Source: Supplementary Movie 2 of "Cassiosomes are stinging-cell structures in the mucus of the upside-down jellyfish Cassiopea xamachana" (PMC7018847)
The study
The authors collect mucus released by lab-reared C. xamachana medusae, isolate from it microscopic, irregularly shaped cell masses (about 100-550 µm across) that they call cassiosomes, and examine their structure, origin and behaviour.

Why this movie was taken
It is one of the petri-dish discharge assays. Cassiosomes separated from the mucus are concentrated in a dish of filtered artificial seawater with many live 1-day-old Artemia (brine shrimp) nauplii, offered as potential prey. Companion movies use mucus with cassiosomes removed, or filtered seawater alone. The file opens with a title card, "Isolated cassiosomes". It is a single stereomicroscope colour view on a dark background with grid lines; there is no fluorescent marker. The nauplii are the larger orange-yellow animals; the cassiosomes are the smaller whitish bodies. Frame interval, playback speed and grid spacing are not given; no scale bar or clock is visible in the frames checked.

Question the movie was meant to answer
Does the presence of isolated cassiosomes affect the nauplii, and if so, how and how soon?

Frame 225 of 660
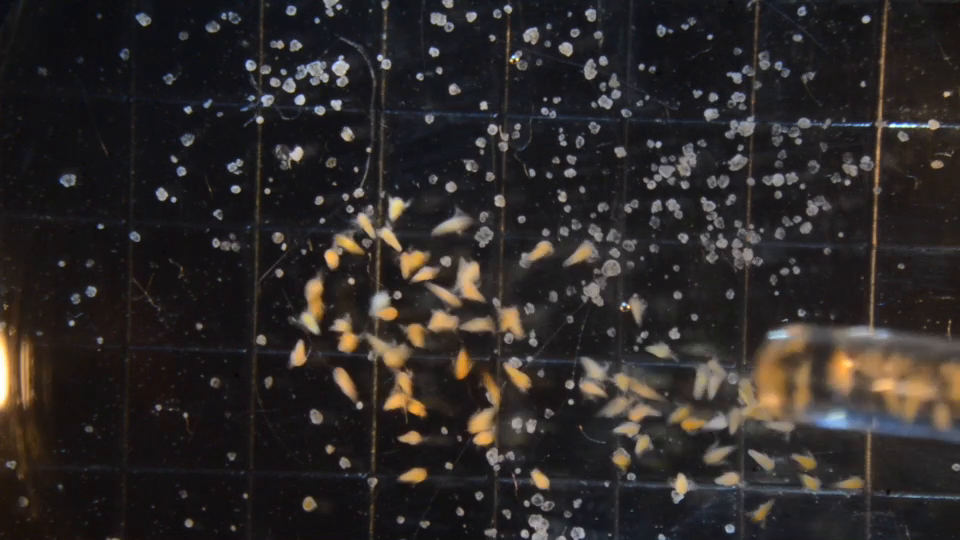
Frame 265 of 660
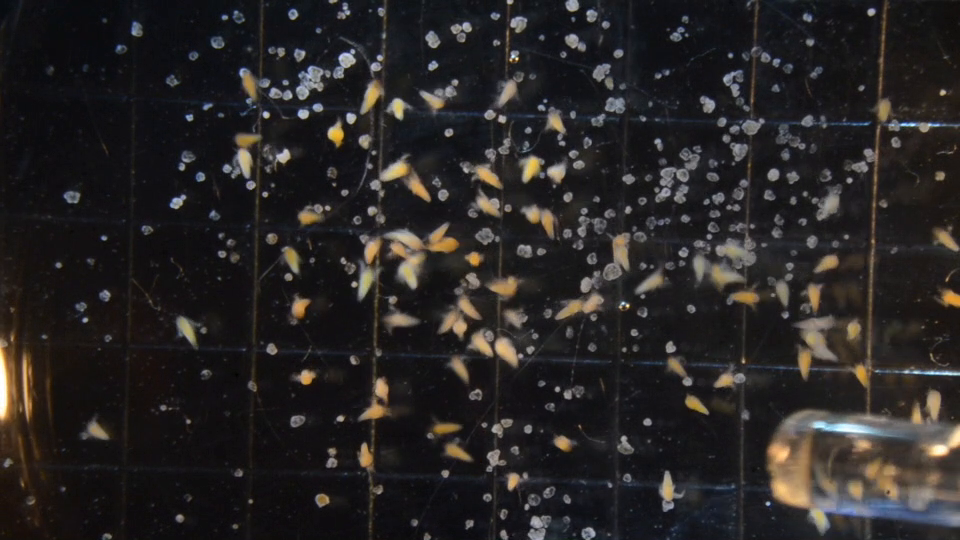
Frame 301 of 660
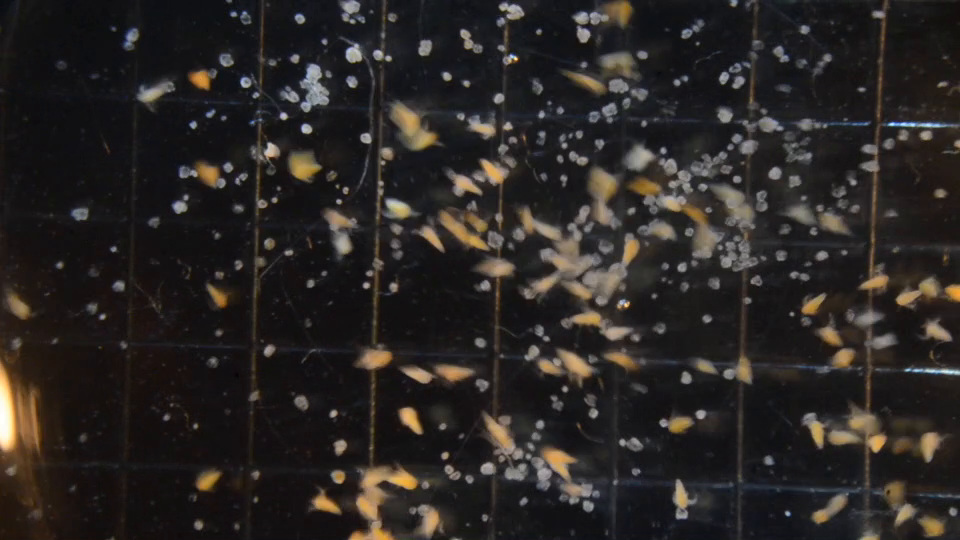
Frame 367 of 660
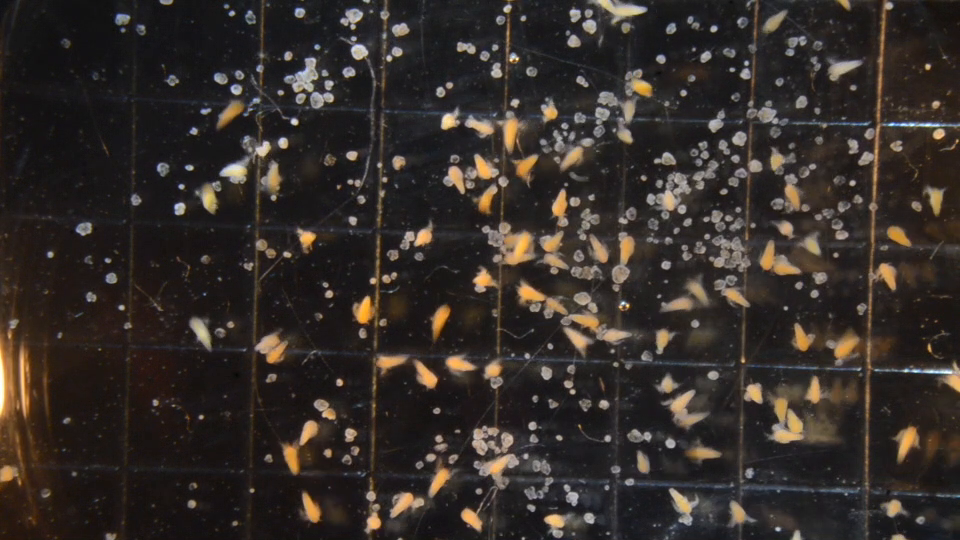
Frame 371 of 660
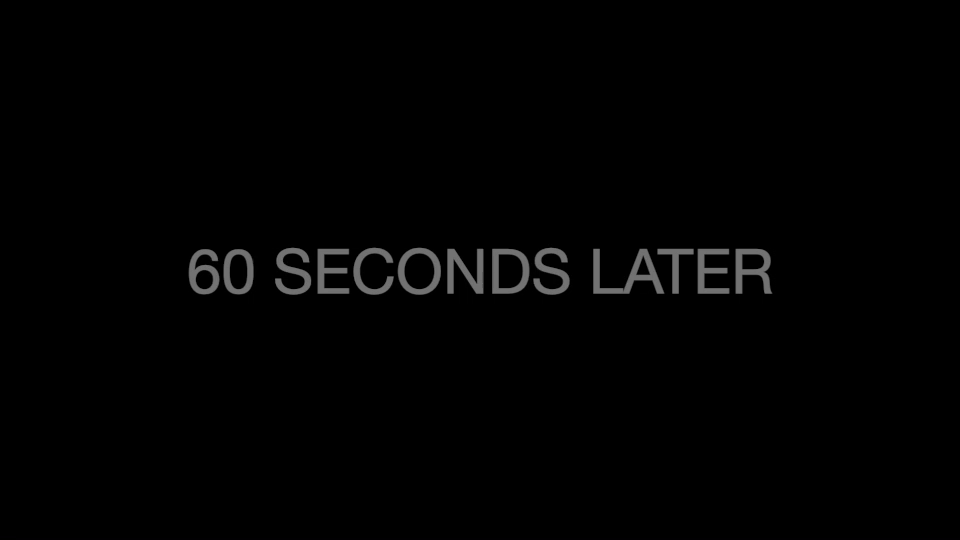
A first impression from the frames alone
Holding and limb arrest come apart, with very different outcomes after apparent capture. Seen: the early captives rock or flip in place, and their limbs or bodies quiet within some 20 to 40 frames of touch. One nauplius held at its limb end near the lower edge still rocks at the end of the film. Inference: tethering and venom action may be separate steps, perhaps carried out by different nematocyst types or needing a minimum dose. The rocking animal's contact time is unknown, so it may simply have been stung late.

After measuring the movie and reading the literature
One firmly held brine shrimp keeps struggling
In one film, one of three closely followed brine shrimp caught on jellyfish stinging balls kept beating until the film ended while the other two stopped, so being hooked is not always quickly followed by being stilled.

What cannot be tested comes first: the rocker's touch time, its fate after the film, its venom dose and the site of hold across many captives are all unavailable. The claim kept is small: of three held brine shrimp followed in this film, two stopped and one did not stop in view.

The clearest capture begins at frames 219-221, when a nauplius meets a lone cassiosome head first. It flips while attached, stops swinging by about 250, and its limbs fix around 253-259. Residual motion then rises again with ripples and reaches its floor only at 337-365, so full stillness may have taken much longer. A second animal, held near an antenna by 281-289, stops at 325-327. Its touch was not seen, so its delay is a minimum.

The exception lies near the lower edge after the one-minute cut. A cassiosome grips one antenna at frame 441, and the animal pivots about it, sweeping its free antenna, to frame 659. Its motion does not decline (22.5 at first, 23.5 at the end), apart from brief pauses; six quiet animals have medians of 1.6-3.3. The first reader thought it might have been stung late. It was held for at least 218 frames, so the same 20-40 frame delay cannot apply. A slow response can: that delay has a seen onset in one animal only, and full stillness of the first captive took over half as long as the rocker was watched.

In Movie 5, one captive carries a cassiosome while stroking and then slows, repeating the lag but not the persistent rocker. Most animals in seawater and nearly all in mucus keep moving.

Cause is inferred. The paper finds only O-isorhizas in cassiosomes, which contradicts a division of labour between nematocyst types. It already reports graded contact: brief contact spares, substantial contact kills. Low effective dose is the best reading. Two observations resist simple versions: another limb-held animal stopped, and the rocker overlapped a second cassiosome at 521-549 without stopping, though overlap may be only in projection.

The nearest opened work is the source itself; Nematostella nematosomes give a similar assay with near-immediate immobilisation. What is left is one clean animal held yet active, not reported in what I read. It refines a known graded effect and needs timed single captures with discharged capsules counted.

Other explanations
(1) Ordinary spread in time to arrest, the rocker being slow or stung late. A single common gross-arrest delay of 20-40 frames does not fit the rocker, whatever its contact time. But that delay has a seen onset in n=1, so a broad spread is fully open: about 15% as a separate account.
(2) Spent or immature cassiosome holding by already everted tubules: about 15%; a form of low dose. SEM passages show collapsed, deployed nematocytes, but charge is invisible here.
(3) Different nematocyst types for holding and venom (first reader): contradicted within cassiosomes, 100% O-isorhiza in Fig. 6. Contaminating free capsules remain possible: about 3%.
(4) Mucus strand or debris tether: the cassiosome sits at the pivot, but a fine filament lies close and mucus alone can retain animals: about 8%.
(5) Passive rocking by cilia or flow: still neighbours and a sweeping free limb argue against: about 2%.
(6) Individual resistance of the nauplius: cannot be excluded, about 2%.

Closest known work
Nearest opened paper: PMC7018847 (source). Same movie, immobilisation on substantial contact, escape after brief contact, mucus trapping without killing. Left as new: one held animal that keeps beating on a cassiosome, and rough delays for two that stop. PMC4877951 (opened at passages): Nematostella nematosomes attach to brine shrimp and immobilise them almost immediately; cnidocysts seen penetrating; passages read describe no prolonged hold without arrest. PMC12654637 (opened at passages): contents of Nemopilema O-isorhizas are cytotoxic and haemolytic, so this type can be venomous; other species, no live prey in passages read. PMC8698115 (opened at passages): contactless stings in people. PMC10826341 (opened at passages): cassiosome survival; no prey assay in passages read. PMC8331849 (not opened; search abstract): siphonophore tentilla with different nematocyst types.

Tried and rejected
Blob tracking of the rocker failed once it touched its neighbour (merged areas about 750-870 px), so registered motion energy was used. Limb site as sole cause was rejected on one limb-held animal that stopped. The mover at (605, 445) was rejected as a second rocker, as no cassiosome is visible on it. Linking animals across the 60 s cut was not possible. Early-clip population motion was not usable for captives: 58-65 of 63-68 detections exceed threshold through ripple and crowding. Motion threshold does not distinguish held from free animals, so the mucus control supports 'still moving', while 'retained' rests on the frames and the authors' caption. A verified count of all held animals in the late clip was not made.

